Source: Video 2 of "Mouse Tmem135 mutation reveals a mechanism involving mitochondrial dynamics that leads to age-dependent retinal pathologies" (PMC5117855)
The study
The authors work with a mouse line from a chemical mutagenesis screen that carries a mutation in Tmem135, a gene for a transmembrane protein whose function was poorly known. They examine the retina of these mice and use cultured cells to ask what the protein does.

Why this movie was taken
To follow the tagged protein and mitochondria together in living cells. The cells are primary fibroblasts from wild-type C57BL/6J (B6) mice, transfected with a TMEM135-eGFP plasmid (green) and stained with MitoTracker Red (mitochondria, red). Single panel, spinning-disk confocal, 100x objective, 37 °C, acquired as rapid Z-stacks, with background subtraction and smoothing. There are 25 frames; the printed clock runs from 0 to about 64 s, so about 2.7 s per frame if evenly spaced. Scale bar 5 µm. No drug or other treatment is mentioned for this movie.

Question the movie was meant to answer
Where is the TMEM135-eGFP signal relative to the mitochondria over time, and what, if anything, happens to the mitochondria during the recording?

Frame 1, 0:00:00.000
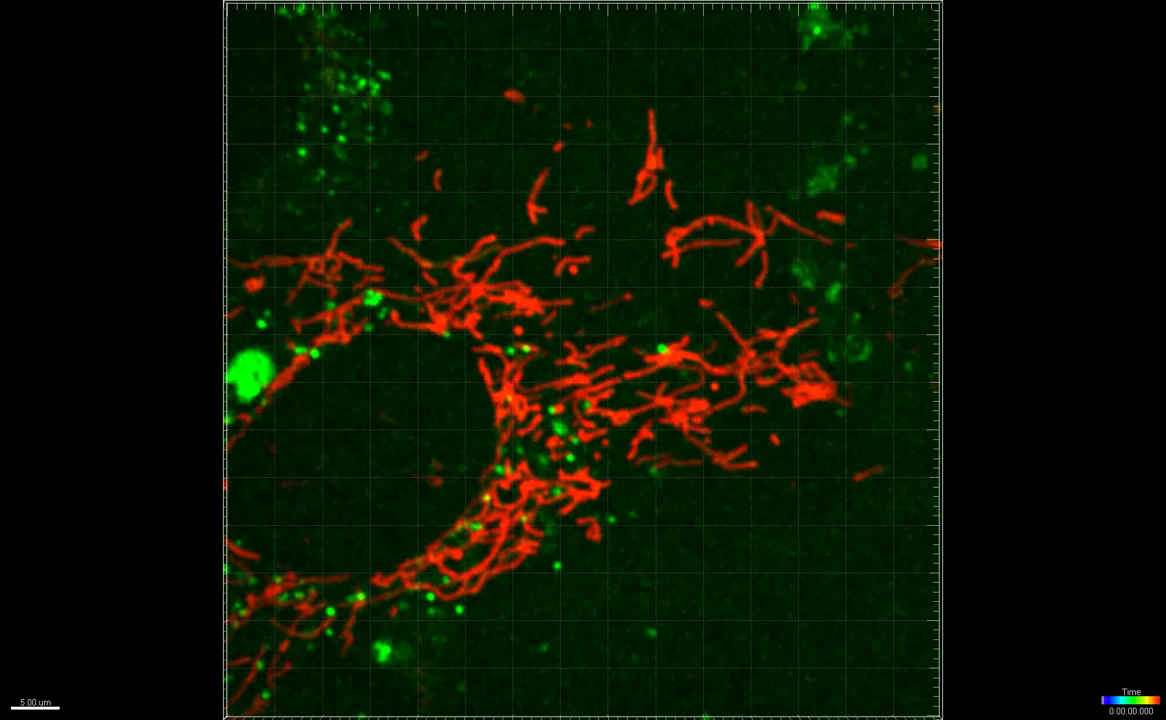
This primary mouse fibroblast maintains its mitochondria as a dynamic network. In mammalian cells generally, mitofusins and OPA1 fuse the tubules, the GTPase Drp1 constricts and cuts them, often where ER crosses, and motors pull them along microtubules. MitoTracker Red loads according to membrane potential, so the strongly stained tubules were probably energised when labelled. The experiment asks where TMEM135-eGFP sits relative to these mitochondria, and whether they divide, fuse or move differently where the two meet.

At the start the network is mostly tubular and partly connected. Long, branched mitochondria crowd around a dark, mitochondria-free region that is probably the nucleus and extend into the cytoplasm, with short rods and a few round ones among them, so fission and fusion both seem to be contributing, and the cell does not look broadly fragmented.

TMEM135-eGFP does not coat the mitochondria. It is concentrated in discrete puncta, probably vesicles or small organelles, many in the perinuclear cytoplasm. Some touch or overlap tubules, including one on a branched cluster away from the nucleus, while others lie free. Overlap in a flattened Z-stack need not mean contact. The large bright body beside the nucleus could be an aggregate of overexpressed protein or a lysosomal compartment; this frame cannot tell.

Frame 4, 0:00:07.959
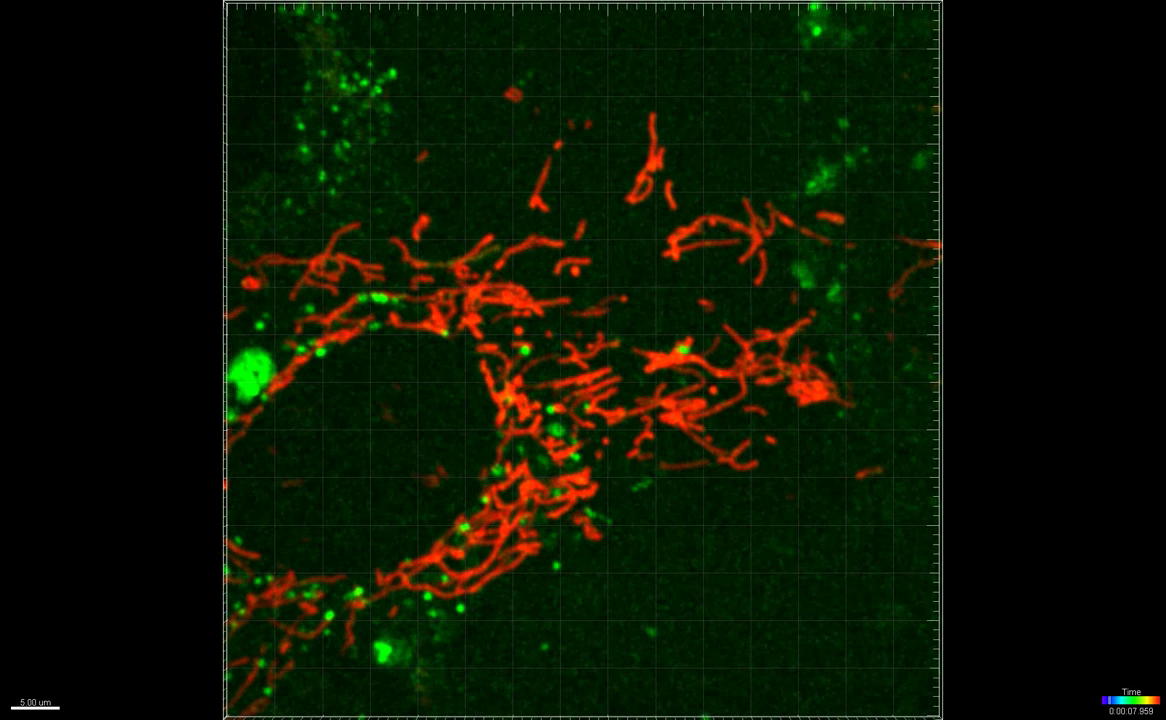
The fibroblast moves TMEM135-eGFP puncta through its mitochondrial network, which otherwise keeps its tubular layout. The punctum on the branched cluster away from the nucleus travels about 2 µm along it in 8 s, in one direction and without leaving it. Sustained, directed travel favours motor transport over diffusion, and staying with the cluster makes chance overlap less likely. It could still be a vesicle on a microtubule that the mitochondria share. Beside the nucleus, clumped puncta spread into a row along a tubule, and two others converge into one spot near a small mitochondrion.

The mitochondria also move. In the outer cytoplasm a short curved one runs several micrometres to a neighbouring rod, meets it end to end by about 5 s, and the two finish as one compact body, by fusion or overlap. No fission is clear at a punctum yet.

A thin, weakly stained tubule above the nucleus shows faint green-channel signal along its length. This could be a little TMEM135-eGFP on the mitochondrion or autofluorescence that stronger MitoTracker staining hides elsewhere, so it does not show that the protein coats tubules.

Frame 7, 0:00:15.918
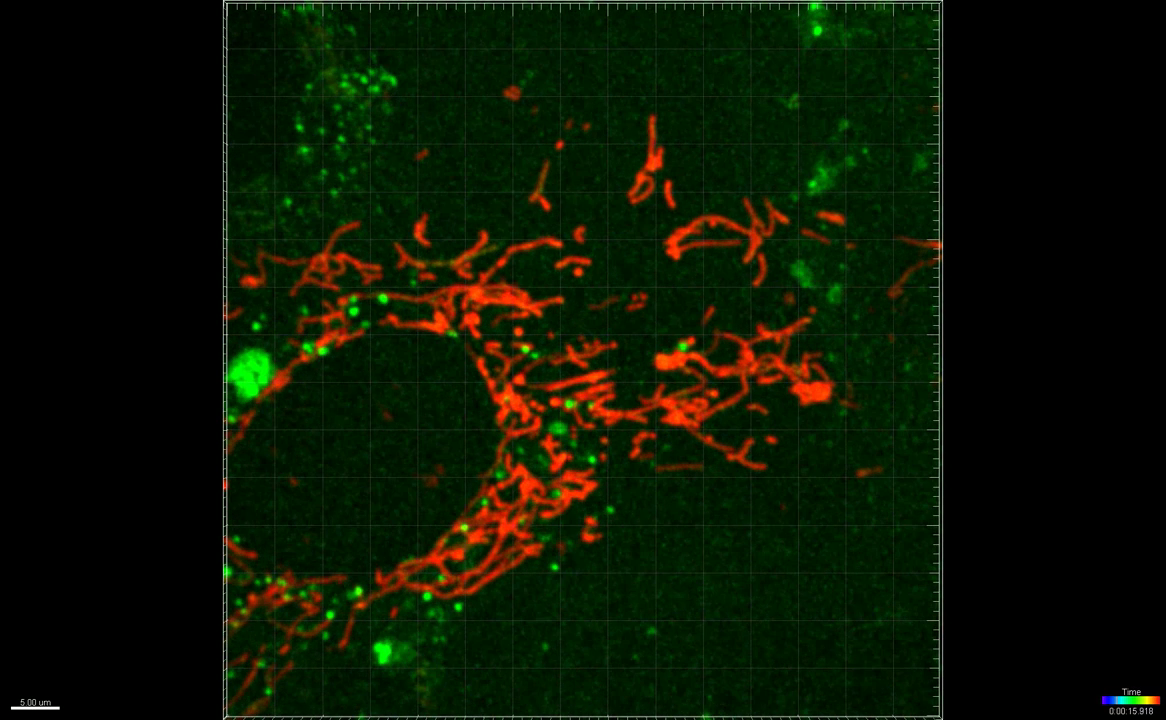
The fibroblast reshapes a mitochondrial end where TMEM135-eGFP has docked. The punctum on the outlying branched cluster stops travelling at the base of a short arm, while the open, forked end beside it draws in within about 5 s and becomes a compact, thick body. This is probably retraction and folding, perhaps with fusion, since the stain is gathered rather than lost. The arm continues just beyond the punctum, but the punctum hides the junction, so this is only a candidate fission site.

Other puncta keep moving: the row above the nucleus breaks apart, one spot near the nucleus resolves into two, and another slides about 2 µm past small, round mitochondria, so many of the contacts are brief.

In the outer cytoplasm, one thin tubule loses about a third of its MitoTracker signal and takes on faint green-channel signal within the last 3 s, but its short foot keeps its stain. It might be a local depolarisation, with eGFP or autofluorescence becoming easier to see. Nearby, a closed mitochondrial loop begins to open at its far tip with no punctum there, by a break or by two touching ends parting.

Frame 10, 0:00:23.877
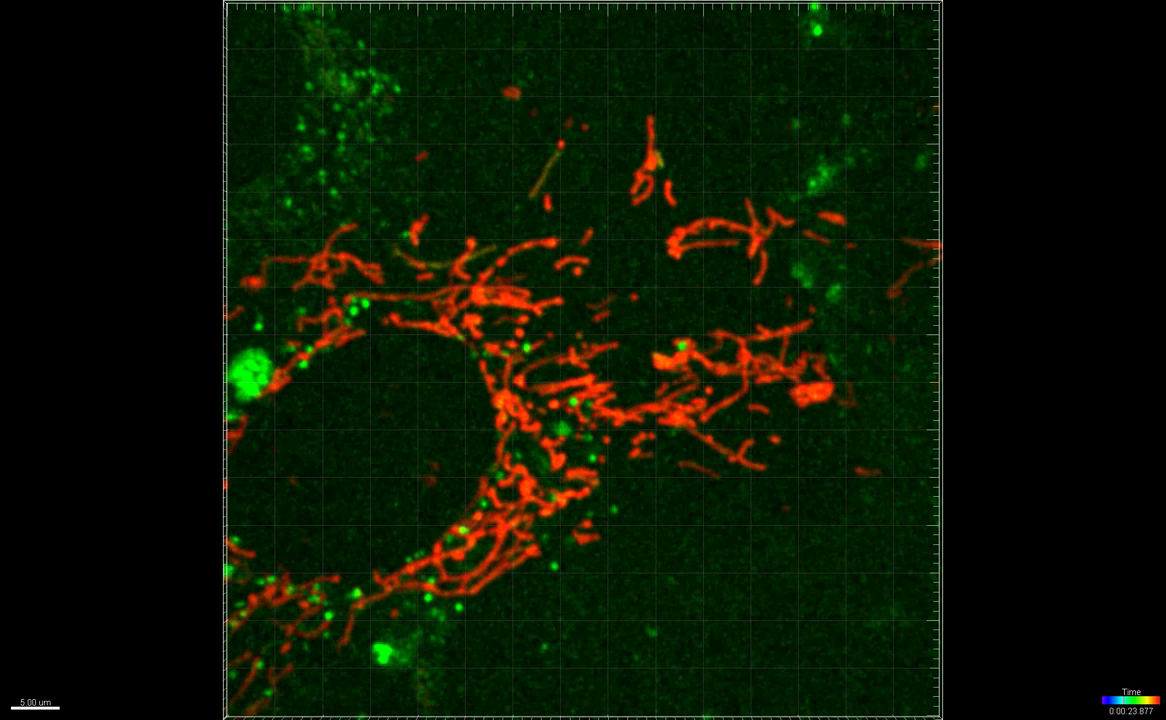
The fibroblast appears to divide a mitochondrion in its outer cytoplasm. The thin tubule that had begun to dim parts from its short, strongly stained foot by about 21 s, then reaches outward to a small mitochondrial dot. Motor pulling may help stretch it. The dimming had stopped at the foot while the two still touched, so their matrices were probably separate before the visible gap; inner-membrane separation is known to precede the outer-membrane break (PMC6406845). Two overlapping mitochondria sliding apart would look similar. No distinct TMEM135-eGFP punctum marks the break; only diffuse green-channel signal lies along the thin piece. The opened loop nearby also stays open.

Local loss of MitoTracker signal now recurs. A short side arm of the neighbouring outer mitochondrion dims within about 3 s and gains green-channel signal while the stem beside it stays strongly stained.

On the outlying cluster, the punctum stays put and the short arm curls around it, still joined to the cluster on one side. Elsewhere transport continues: above the nucleus, one punctum moves nearly 2 µm along a tubule to another but stays distinct, while another, probably the same one throughout, crosses the weakly stained tubule to reach a short mitochondrion.

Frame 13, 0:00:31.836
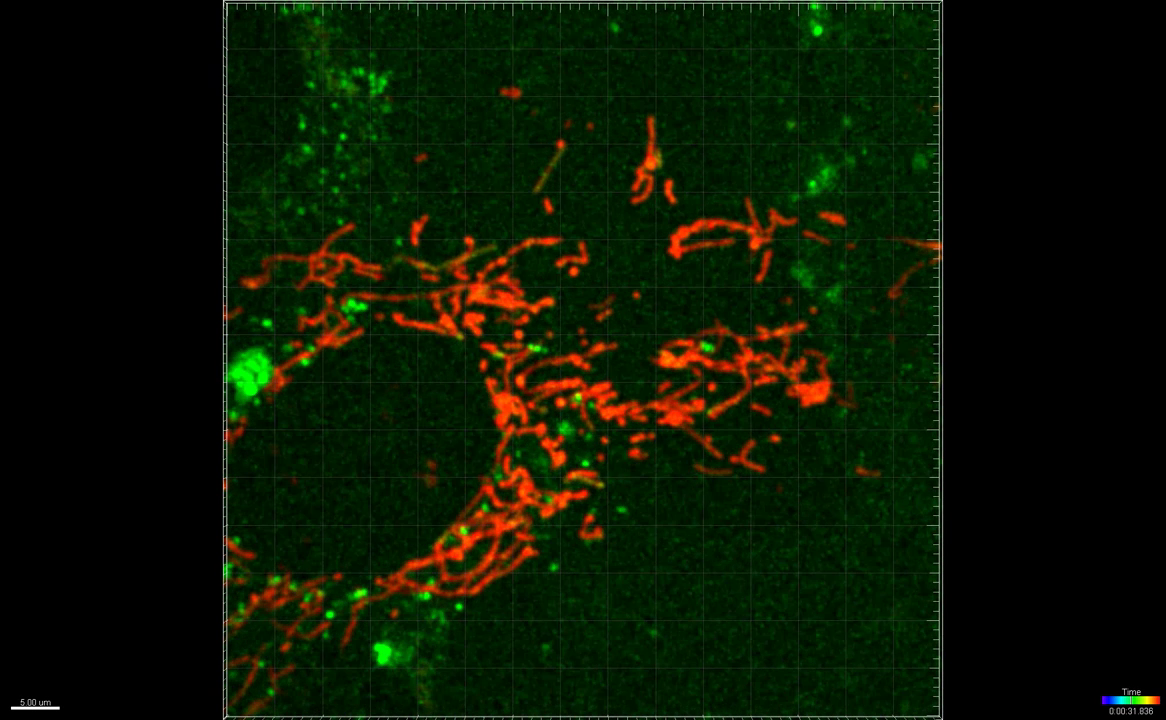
The fibroblast restarts transport of the TMEM135-eGFP punctum on the outlying branched cluster. It creeps at first, then speeds up, covering about 2.5 µm away from the nucleus, still along the cluster. Stop-and-go motion like this fits motor-driven cargo. As the punctum leaves, the arm that had curled around it lies over the cluster as a short rod, and its former junction has become thin and doubtful, so a cut at the docking site stays possible.

Above the nucleus, a short rod moves over 1 µm and meets a curved mitochondrion, forming a continuous hook. This is a candidate fusion without a punctum at the junction, though overlap is possible.

Beside the nucleus, the bend of a looped mitochondrion, well stained until about 21 s, loses about a third of its MitoTracker signal by 27 s, gains relative green-channel signal and separates from the loop's lower branch, leaving a thin, weak tubule beside a well-stained rod. This could be another division with a depolarised piece, or a bright branch withdrawing from over a weak tubule; no punctum lies there.

The network as a whole is also contracting: its traced length has fallen by about a tenth since the start.

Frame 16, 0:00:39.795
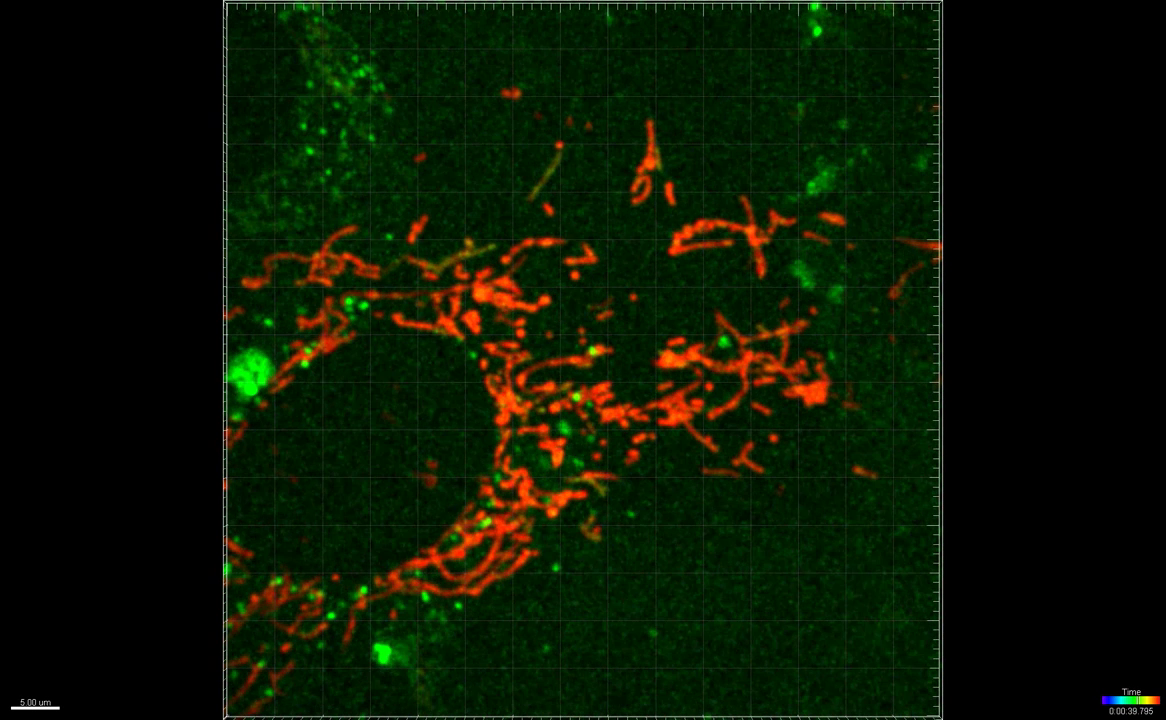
The fibroblast probably divides the outlying mitochondrion at the place where the TMEM135-eGFP punctum had docked. By about 34 s a clear gap separates the former arm from its stub; the arm shifts about 1.5 µm and by 40 s is a free rod about 2 µm long. The punctum had left only seconds before and moves on nearly 2 µm. This is the first good candidate for fission at a TMEM135 site, although a small overlapping mitochondrion sliding away could look alike, and the punctum was not at the gap when it became visible.

Elsewhere a punctum runs about 6 µm outward from the nucleus in 5 to 6 s, then halts near the tip of a tubule. A steady 1 µm/s in one direction suggests a motor on a microtubule. In transit it appears as a row of evenly spaced dots, probably one vesicle caught at successive Z-planes, so two touching dots need not be two puncta.

Below the weakly stained tubules beside the nucleus, a small hooked mitochondrion loses over a third of its MitoTracker signal within about 5 s and gains green-channel signal. This supports local depolarisation, with eGFP unmasked or flavin autofluorescence rising, although defocus could contribute to the dimming. No punctum marks this change.

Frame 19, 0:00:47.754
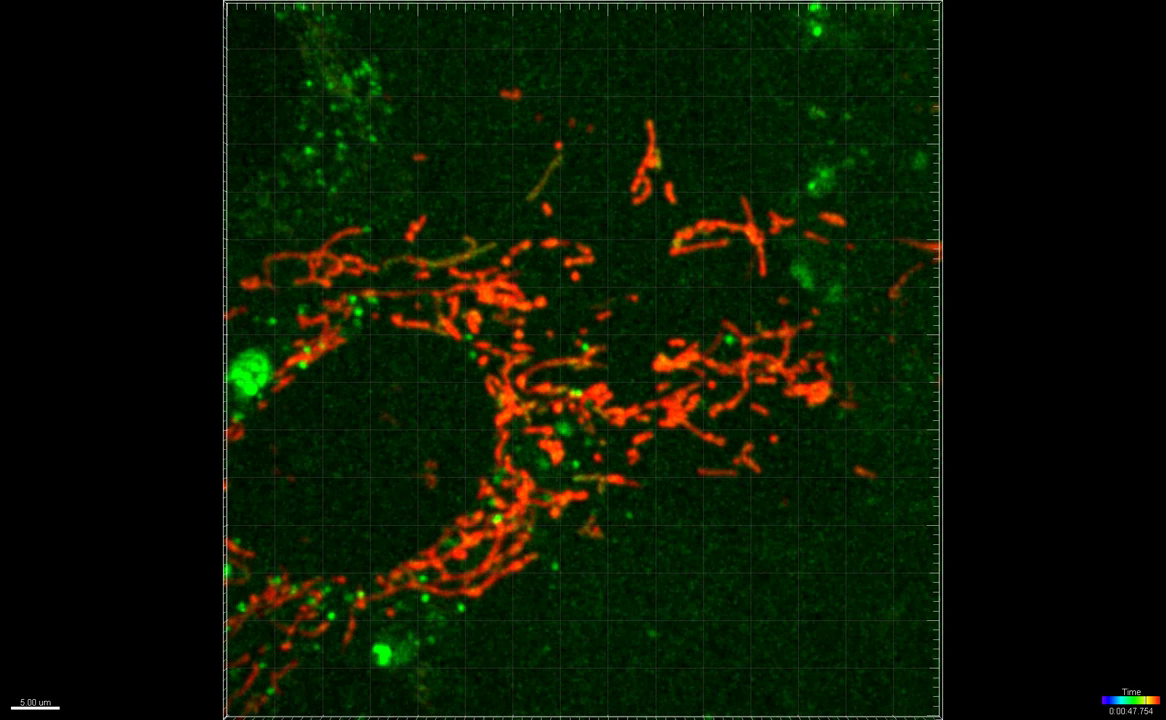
The fibroblast appears to divide a mitochondrion above and to the outer side of the nucleus. Its curved tubule opens a gap between about 42 and 45 s, then remains as a line of short, well-stained pieces. Persistence of the gap favours fission, probably by Drp1, although an end-to-end contact could simply have parted. No TMEM135-eGFP punctum marks the gap.

The punctum that had halted near a tubule tip now shifts to the tubule's side. The tubule runs past it uncut while its tip dims, so that fission candidate weakens. Another punctum stays between a tubule end and a thick mitochondrial body and appears as two touching dots. It could be tethered at that junction; the tubule segment next to it has become weakly stained, but no division is visible yet. The outlying punctum barely advances, and the rod left behind it stays free of the cluster.

Below, a strongly stained rod slides about 2 µm outward ahead of a weakly stained tubule. Their sharp staining boundary suggests separate matrices. The small hooked mitochondrion stays weakly stained, at about 60% of its earlier MitoTracker signal, so its change was not a brief flicker or a passing loss of focus.

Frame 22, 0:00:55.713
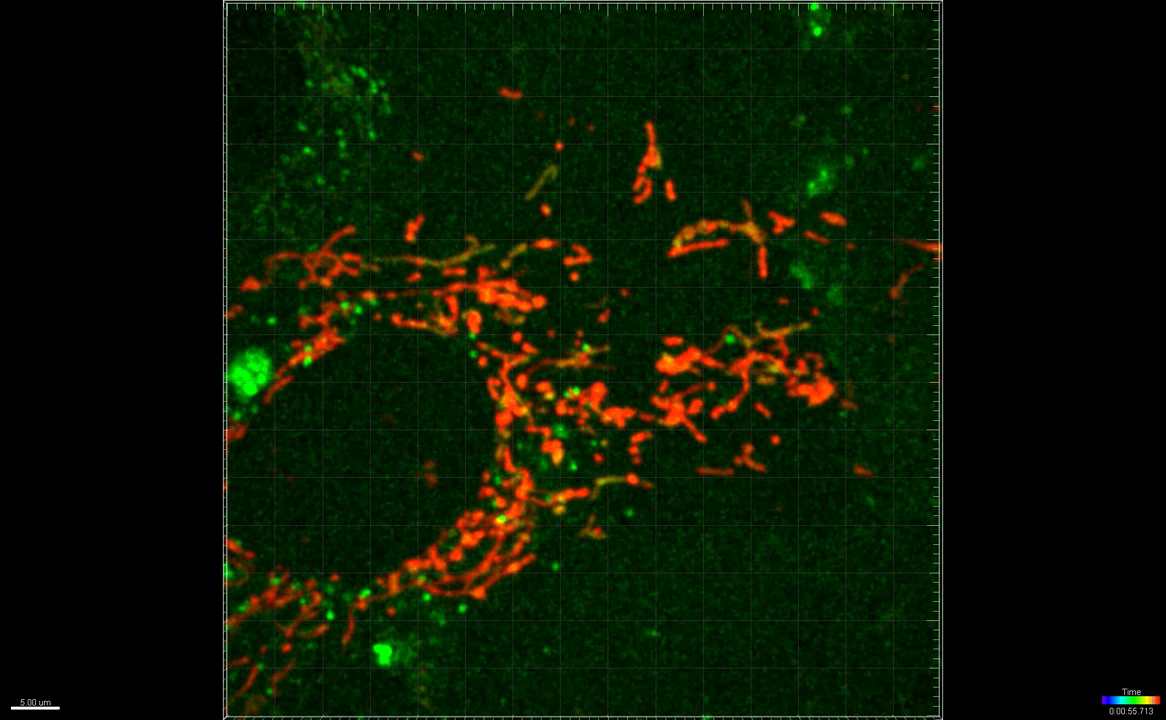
The fibroblast now loses MitoTracker signal from several mitochondria within seconds. The upper arm of the outlying cluster changes abruptly by about 53 s and the arched mitochondrion beyond it by about 56 s. Both gain green-channel signal while neighbours stay strongly stained, so uniform bleaching is unlikely. Abrupt, organelle-by-organelle change fits depolarisation, with oxidised flavins or unmasked TMEM135-eGFP brightening the green channel. Illumination of dye-loaded mitochondria may contribute: irradiating the MitoTracker dye CMXRos caused rapid loss of potential in another cell line (PMC6009383). From the recent division above the nucleus, the inner pieces dim by 53 to 56 s while the piece across the gap stays bright. The two sides of the gap therefore behave as separate compartments, which strengthens fission.

The punctum between the tubule end and the thick body may now mark a division. The weak segment next to it draws away by about 50 s and the tubule gives way to short, rounded pieces, while the punctum remains beside the thick body and later shows two dots. This is a second candidate for fission near TMEM135-eGFP, although the breaks extend along the tubule and refolding is possible.

The outlying punctum stays still beside its dimming arm, without an obvious cut there. Other mitochondria change without a punctum, so contact is not required.

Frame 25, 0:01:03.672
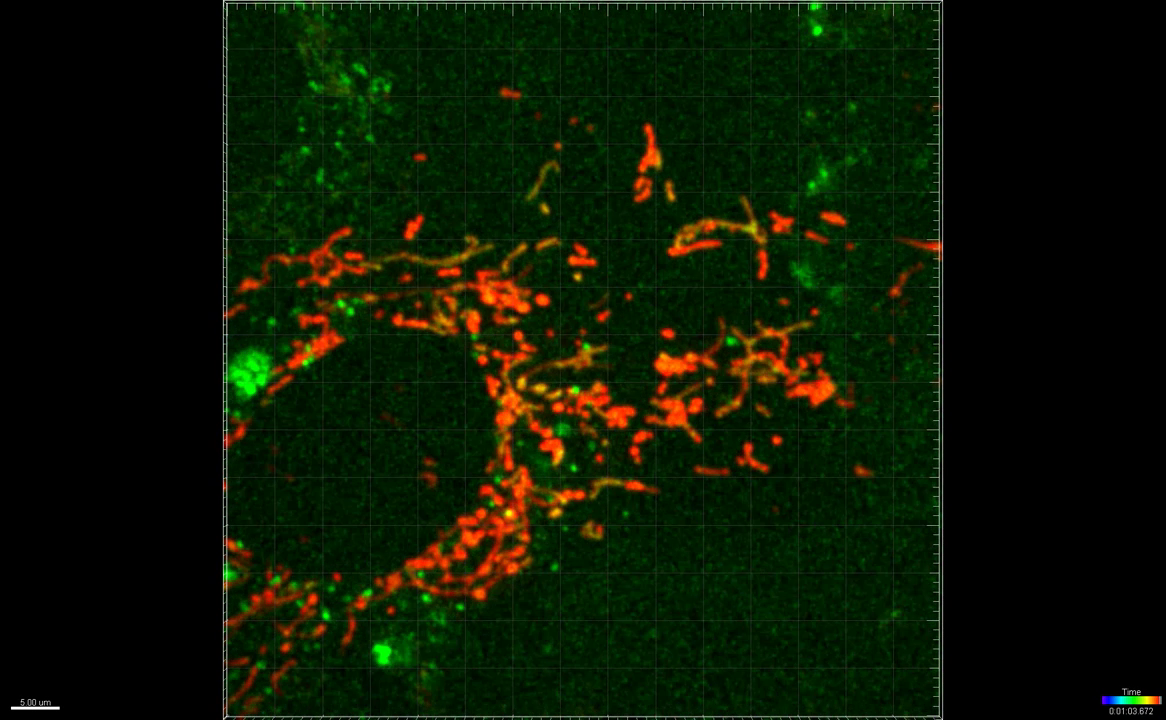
The fibroblast spreads the loss of MitoTracker signal to more mitochondria, again one organelle at a time. The outer piece of the divided tubule above the nucleus and a rod in the outer cytoplasm change between about 58 and 61 s, then a small dot, and the lower arm of the outlying cluster only in the last 3 s, while adjacent rods stay strongly stained. Depolarisation remains the likeliest reading, and its growing frequency late in the recording suggests light-induced stress, though nothing here measures potential directly.

Between the perinuclear mitochondria and the thick body, the broken tubule persists as a line of short, rounded pieces, the remaining bright ones turning weak by the end, with the TMEM135-eGFP punctum at their outer end. Their persistence strengthens fission, but stress-induced beading without complete scission could look similar. The rod freed from the outlying cluster stays separate and rounds into a ball by about 58 s.

The outlying punctum and the one beside the uncut tubule stay put, with no division at their present sites. By now the network's traced length has fallen by nearly a fifth and its tubules look about a fifth thicker. Overall, TMEM135-eGFP puncta travel along and pause beside mitochondria, twice at or near a probable division; the movie shows association, not that the protein causes fission.

